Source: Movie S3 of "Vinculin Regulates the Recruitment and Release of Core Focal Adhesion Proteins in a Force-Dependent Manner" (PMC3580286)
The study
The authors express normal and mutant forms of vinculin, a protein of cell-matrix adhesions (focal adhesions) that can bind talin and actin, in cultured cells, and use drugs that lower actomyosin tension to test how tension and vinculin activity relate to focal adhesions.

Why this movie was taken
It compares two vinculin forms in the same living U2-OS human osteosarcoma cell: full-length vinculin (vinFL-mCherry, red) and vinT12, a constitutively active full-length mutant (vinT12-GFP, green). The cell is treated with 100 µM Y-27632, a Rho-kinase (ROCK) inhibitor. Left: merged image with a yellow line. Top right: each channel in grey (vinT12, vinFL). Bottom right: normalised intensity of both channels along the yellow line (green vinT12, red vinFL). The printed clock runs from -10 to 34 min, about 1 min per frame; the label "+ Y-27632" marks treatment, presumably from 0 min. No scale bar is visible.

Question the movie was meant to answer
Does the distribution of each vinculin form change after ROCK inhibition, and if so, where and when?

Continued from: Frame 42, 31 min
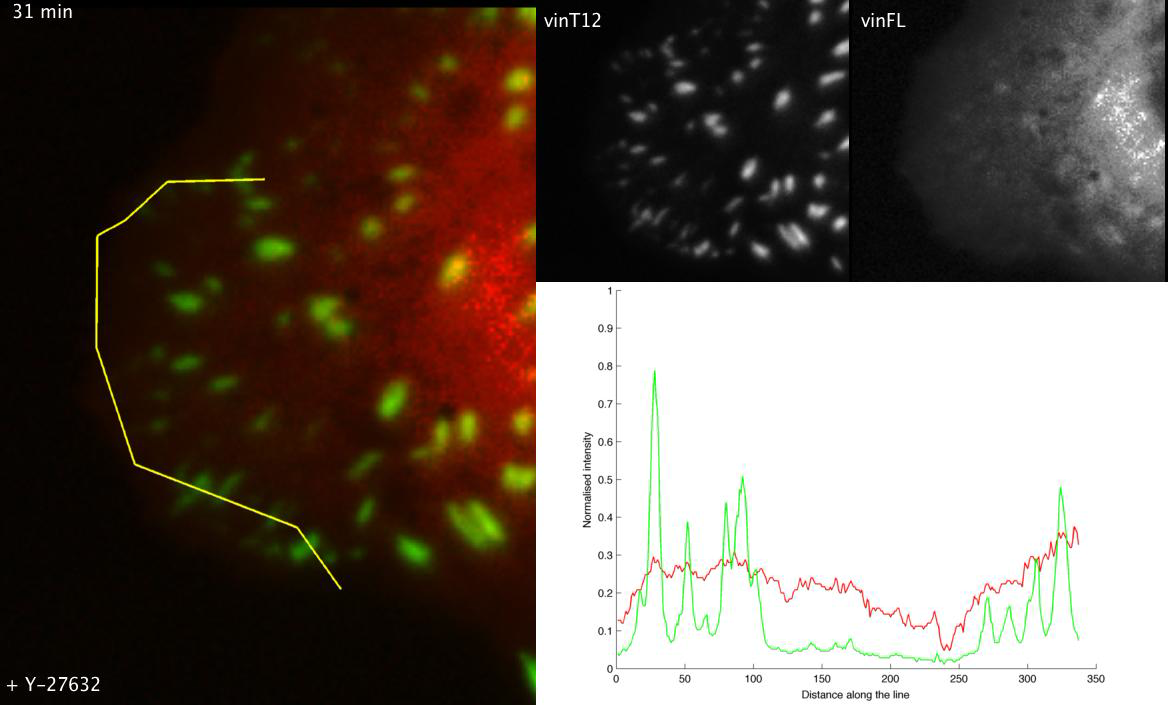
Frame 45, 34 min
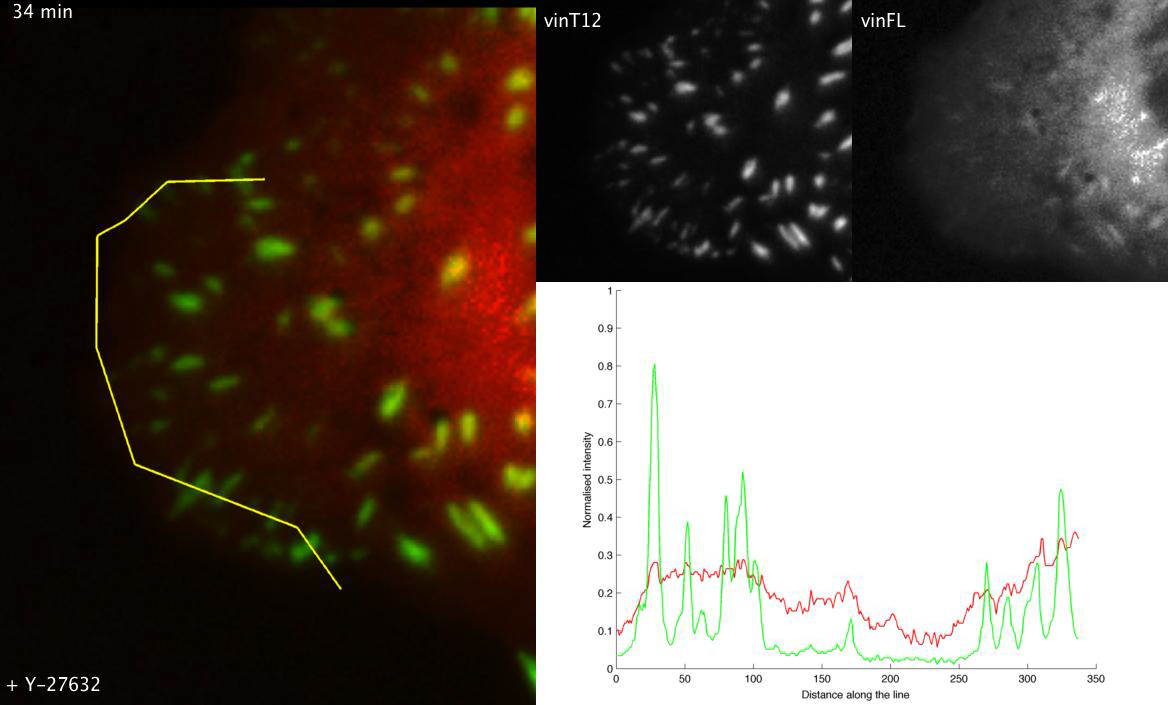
The adhesions hold their low-tension state to the end of the movie: vinT12 stays bound in the larger ones while most vinFL at the edge remains diffuse. At the strongest edge adhesion, vinFL stays near 0.28 to 0.30, barely above its surroundings, while vinT12 ends near 0.80. The larger adhesions keep their arrangement, and those near the cell body still hold about half of their vinFL.

Most vinT12 peaks recover a little from 31 min, which fits sharper focus rather than new binding. One small edge adhesion, from about 0.18 to 0.28, only returns to the level it had a few minutes earlier. A second is different: its vinT12 has crept up from about 0.05 at 20 min to 0.13, with a small vinFL bump, so a small adhesion may be forming or sliding under the line. In other cells vinT12 supports growth of new adhesions in this drug (PMC7039207).

Diffuse vinFL at the outermost margin dips slightly but stays above its level before the drug, and the margin remains advanced, so the spreading has held. Overall, retaining vinFL probably requires ROCK-dependent tension far more than retaining vinT12 does in large adhesions, although tension was not measured and drug washout is not shown.

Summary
Focal adhesions link integrins through talin to actin. Vinculin reinforces that link and, from other work, depends on myosin tension to stay open and bound. Before the drug (-10 to -1 min), both vinculins occupied the same adhesions, with extra vinFL in the cytosol; large adhesions were stable, while the faintest peripheral ones were already losing both forms. After Y-27632, nothing clearly changed until 3 min, when vinFL left adhesions everywhere, large ones losing about a third of it by 4 min. At the strongest edge adhesion, vinFL fell from 0.74 at 2 min to 0.46 at 7 min, paused, and reached about 0.28 at 34 min. Adhesions near the cell body ended with about half of their vinFL, the others with about a third. The largest adhesions kept their places and nearly nine tenths of their vinT12, but most of the faintest lost more than 40% of theirs. From about 23 min the margin spread outward and smoothed, without its adhesions moving out.

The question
Yes, the distributions change, and the two forms differ. VinFL leaves adhesions from 3 min, fast at first and then slowly to about 25 min. Its diffuse signal persists, and total vinFL signal over the cell does not fall, so bleaching cannot explain the loss. VinT12 stays in the larger adhesions but falls in small ones, part of it before treatment. Comparing 2, 4, 13 and 34 min shows this best. In a companion movie of vinculin-null mouse cells in the same drug, vinFL adhesions mostly fade by 20 to 30 min, vinT12 adhesions fade less, and those of vinT12-A50I, which cannot bind talin (PMC7039207), disappear, so talin binding is probably what holds vinT12. The movie answers the question for this cell but only partly explains the cause: tension and conformation are not measured, there is no vehicle control or washout, and the two forms carry different fluorophores.

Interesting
1. Active vinculin protects mainly large adhesions. Of the brightest third, none lost more than 40% of its vinT12; of the faintest third, about three quarters did, with a step at 3 to 4 min on top of earlier turnover. Fairly sure of the pattern; slight blur at 4 min may exaggerate the step. Small adhesions may have too few talin links to survive. Test: track every adhesion with a talin or paxillin marker and a vehicle control.

2. Adhesions near the cell body retain vinFL longest, although in HeLa cells without vinT12 central adhesions dissolve faster than peripheral ones in Y-27632 (PMC3767655). They may keep residual tension or more exposed talin sites. Fairly sure of the pattern, unsure of the cause, because diffuse signal and granules are strong there. Test: talin tension sensors with TIRF, and blebbistatin.

3. VinFL leaves in two phases, a drop within about two minutes and a drain over tens of minutes. In HeLa cells vinculin exchanges faster in the drug, with release exceeding binding, and traction falls in under 20 s after myosin inhibition (PMC3767655), so slow loss of tension is an unlikely brake. A remaining pool of exposed talin sites, or competition with vinT12, might set the slow phase. This is speculative. Test: FRAP of vinFL during treatment, with traction force, with and without vinT12.

